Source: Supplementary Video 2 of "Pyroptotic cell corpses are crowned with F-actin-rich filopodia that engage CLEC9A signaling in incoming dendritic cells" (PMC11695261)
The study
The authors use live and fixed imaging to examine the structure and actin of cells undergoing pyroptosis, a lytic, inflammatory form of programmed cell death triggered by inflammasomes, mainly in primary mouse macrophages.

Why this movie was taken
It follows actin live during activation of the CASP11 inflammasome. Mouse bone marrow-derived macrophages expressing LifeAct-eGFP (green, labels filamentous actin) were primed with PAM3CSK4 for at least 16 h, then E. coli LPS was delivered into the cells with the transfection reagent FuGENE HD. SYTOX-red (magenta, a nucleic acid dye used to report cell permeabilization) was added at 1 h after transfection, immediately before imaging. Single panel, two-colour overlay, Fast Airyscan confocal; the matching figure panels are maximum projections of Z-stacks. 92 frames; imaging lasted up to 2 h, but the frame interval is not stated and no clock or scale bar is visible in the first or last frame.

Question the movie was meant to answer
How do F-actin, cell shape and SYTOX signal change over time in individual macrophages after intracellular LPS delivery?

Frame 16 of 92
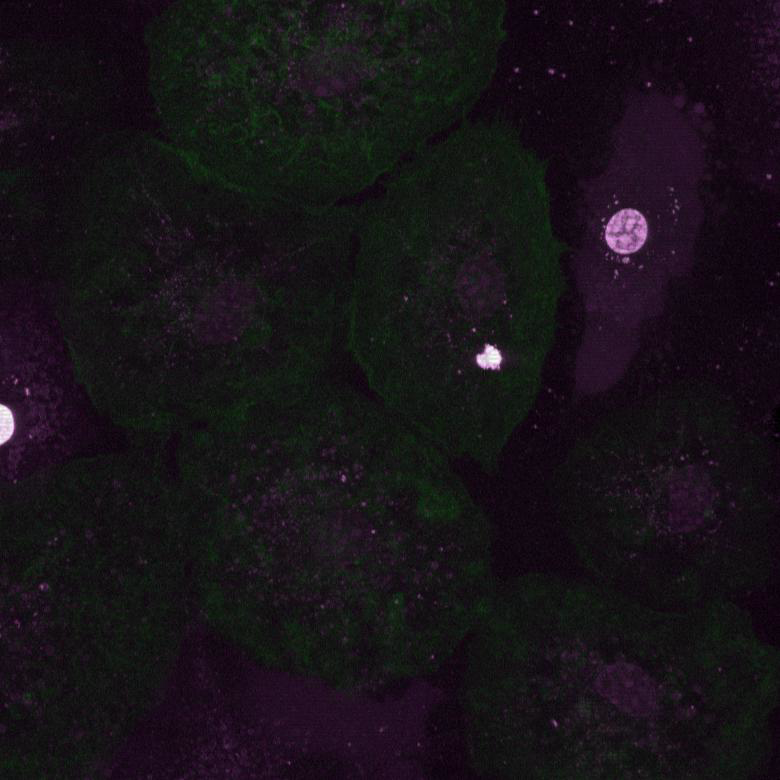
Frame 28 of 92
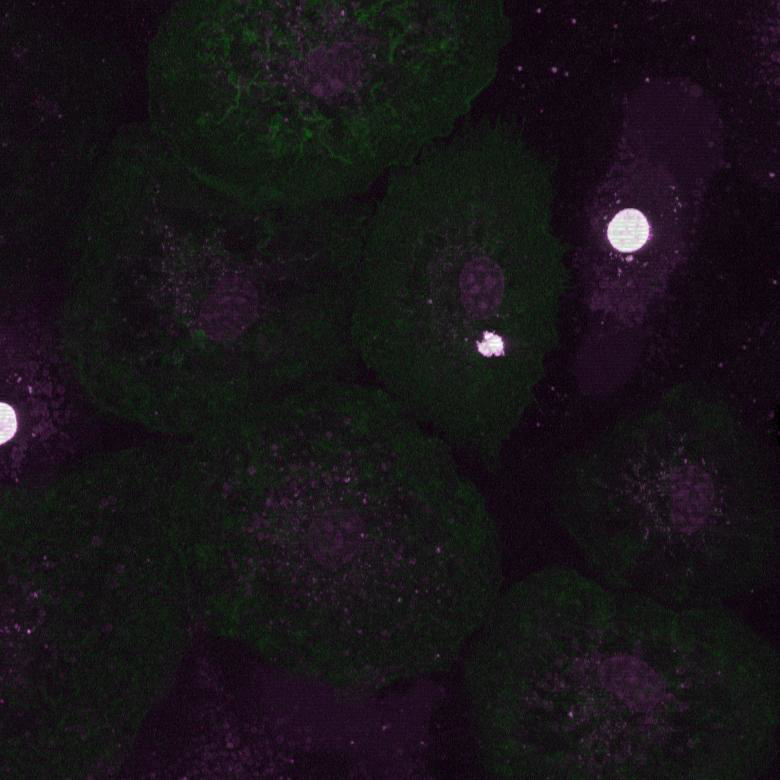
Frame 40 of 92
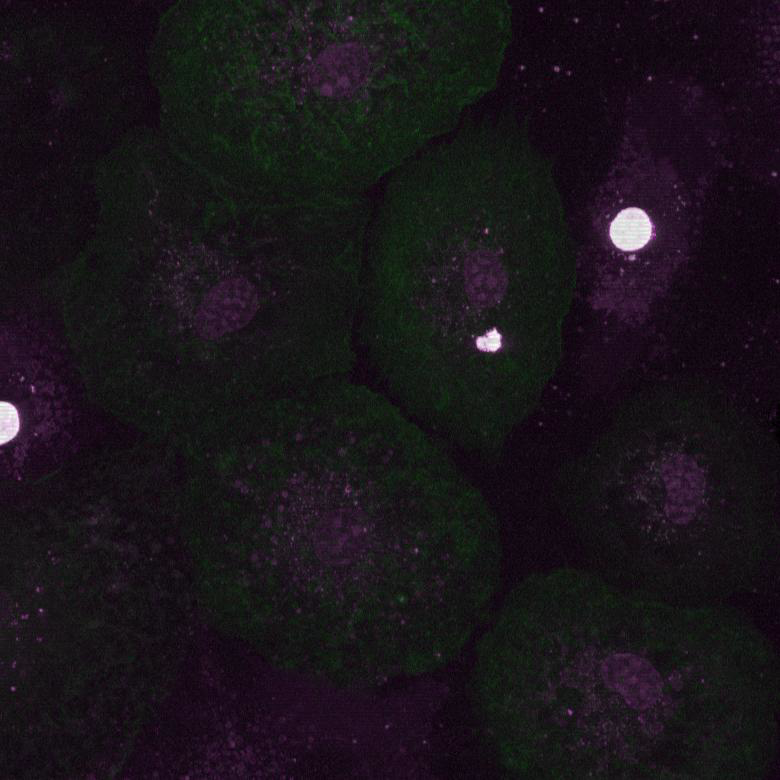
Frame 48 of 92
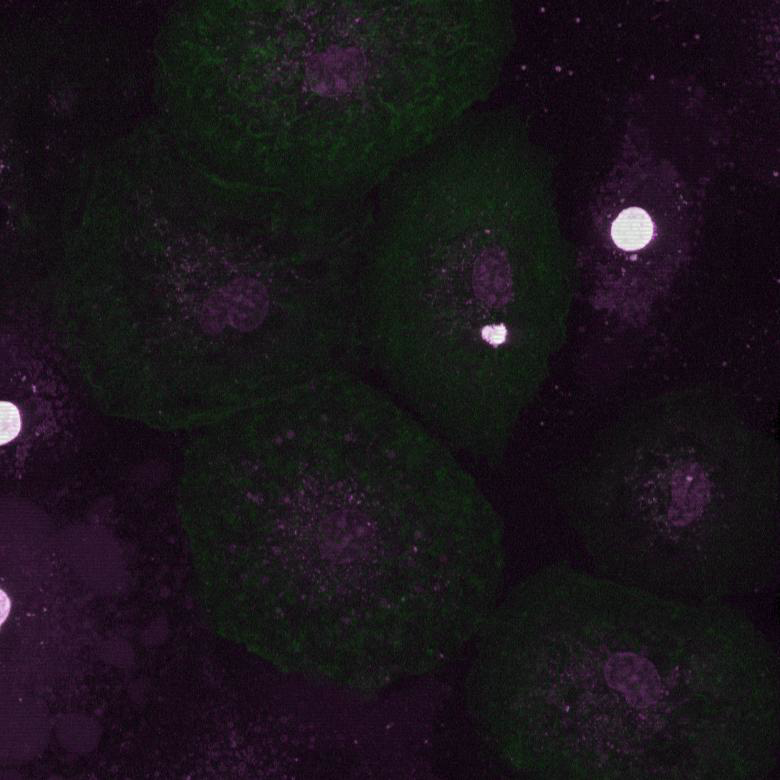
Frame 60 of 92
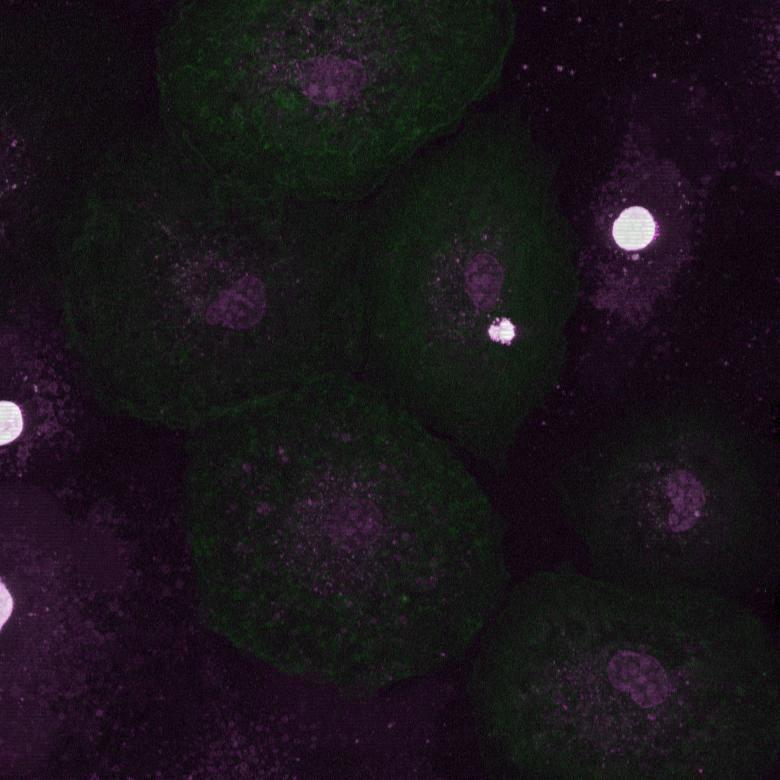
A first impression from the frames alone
Ordered F-actin dissolves into a smooth LifeAct haze before strong SYTOX entry in all three dying cells. Each cell loses its folds or meshwork while its nucleus is no brighter than those of survivors; SYTOX follows one to three frames later, then LifeAct nearly vanishes. Because LifeAct is still in the cell as haze when structure is lost, filament disassembly explains this step better than reporter leakage. Known biology allows early calcium or ATP changes through a few gasdermin D pores, but an upstream actin-severing or protease step is also possible. This bears directly on the movie's question, so its novelty beyond the paper may be limited.

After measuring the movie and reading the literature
Some dying macrophages smooth their actin before lysis
Minutes before dye floods their nuclei, 1 of 3 dying macrophages clearly (and 1 partly) in this movie, and 4 of 7 in the sister movie, lose their patchy actin texture within a few frames while the actin probe is still inside the cell.

Macrophages about to undergo pyroptosis were said to lose ordered F-actin, leaving a smooth LifeAct haze, before strong SYTOX entry in all three dying cells. That is clear in one of three. The elongated macrophage loses its actin patches over frames 9-11 while keeping its LifeAct; nuclear SYTOX rises measurably from frame 12, one frame later, and floods in at 15-16. Spikes are visible at the edge at frame 14, then LifeAct is lost. The uppermost cell is partial: its interior smooths at frame 86, but only by one of two texture measures, its nucleus had been brightening for over 20 frames, and a peripheral actin band survives. The lower-left cell shows no measurable step. One survivor smooths slowly without lysing, and an automatic drop test picks out only the elongated cell.

The sister LifeAct movie, made with nigericin, supports a real event: 4 of 7 dying cells drop their texture within one to three frames with green signal still present, 8-13 frames before nuclear SYTOX is strong. Three of seven are gradual, dim or confounded. Neighbours keep their texture in the same frames. A green nuclear rim strengthens in all four stepping cells, but only in one is it well above the SYTOX rim (about 0 to 7 grey levels, SYTOX about 2). In the main movie the rim is barely detectable at the step, and central green rises generally, so shape change contributes. Edge spikes follow in the stepping cells viewed closely.

Seen: loss of patches, retained probe, later SYTOX, later spikes. Untested: cause. 'Dissolves' is too strong, because LifeAct also labels unpolymerized actin and some F-actin structures persist or form. A calcium-mediated actin reset fits best: calcium influx disassembles cortical actin and drives INF2-dependent polymerization at the ER (abstract only). The source paper shows gasdermin-dependent calcium entry before filopodia, but not in LifeAct cells; no LifeAct movie lacks gasdermin D. Ordinary cessation of ruffling with a height change remains a serious rival. SYTOX-red is a late reporter, so the step is not placed before the first pores.

The nearest paper opened is the source itself: cells 'cease ruffling' before projections grow, and Extended Data Fig. 1 shows these cells with attention to the edge. Left as new are the timed internal smoothing and the nuclear rim, not described in the passages read. Pyroptotic astrocytes show cytoskeletal depolymerization and NETosis early actin loss (title). It is a new case of a known kind. Decisive tests: LifeAct with a calcium reporter, EGTA, and Gsdmd- or Inf2-deficient macrophages.

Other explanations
(a) Ordinary end of ruffling plus change of cell height or shape in projection, without net depolymerization; the rim would then be unmasked rather than made. For: the paper says cells cease ruffling before projections, Video 3 shows ruffles fading first, and central green rises generally. Against: abruptness and a rim stronger than its surround. About 35%.
(b) Upstream severing/protease step without calcium, or ATP loss: no direct evidence; about 12%. Filopodia assembling afterwards speaks against ATP loss.
(c) Reporter leakage: about 3% for the first step, since green is kept; it explains the later fall.
(d) Focus, bleaching, display: about 5%; neighbours keep texture in the same frames, but raw Z-stacks are unavailable.
(e) SYTOX bleeding into green: explains bright late nuclei, and could contribute to the rim in 3 of 4 cells; not in the elongated cell of Video 1.
'Before permeabilization' is not established: only 'before STRONG SYTOX entry'. Faint nuclear SYTOX is present or creeping at the step in several cells.

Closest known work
OPENED (keyword passages): PMC11695261, the source and nearest opened paper: ruffling stops, then calcium-dependent filopodia; what is left as new is the internal LifeAct smoothing as a timed step and the nuclear rim. PMC8293990: cytoskeletal depolymerization in pyroptotic astrocytes, cites caspase-1/cofilin; no ordering against dye entry in passages read.
NOT OPENED: PMC5140269 (calcium-mediated actin reset, abstract): calcium influx disassembles cortical actin while INF2 polymerizes actin at the ER, reversing in minutes; same pattern in kind, differs in being transient and its abstract does not mention pyroptosis. PMC7502743 (title only): actin disassembly is early in NETosis. PMC12868199 (abstract): calcium/INF2 perinuclear rim in other cells. PMC9558009 (abstract): INF2 actin redistribution in ischaemic neurons.

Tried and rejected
Leakage as cause of the first step (green kept). Duplicate frames. 'All three cells' (1 clear, 1 partial, 1 fails). 'Nucleus no brighter than survivors' for the uppermost cell. Complete actin dissolution (peripheral band and spikes remain). The 5-frame-drop detector found only 1 of the 3 dying cells. First Video 1 measurement used misplaced windows; discarded for a check. Video 1 lower-left and far-left cells gradual or confounded, lower-right too dim. Fluo-4 timing cannot be tied to LifeAct, never in the same cell.

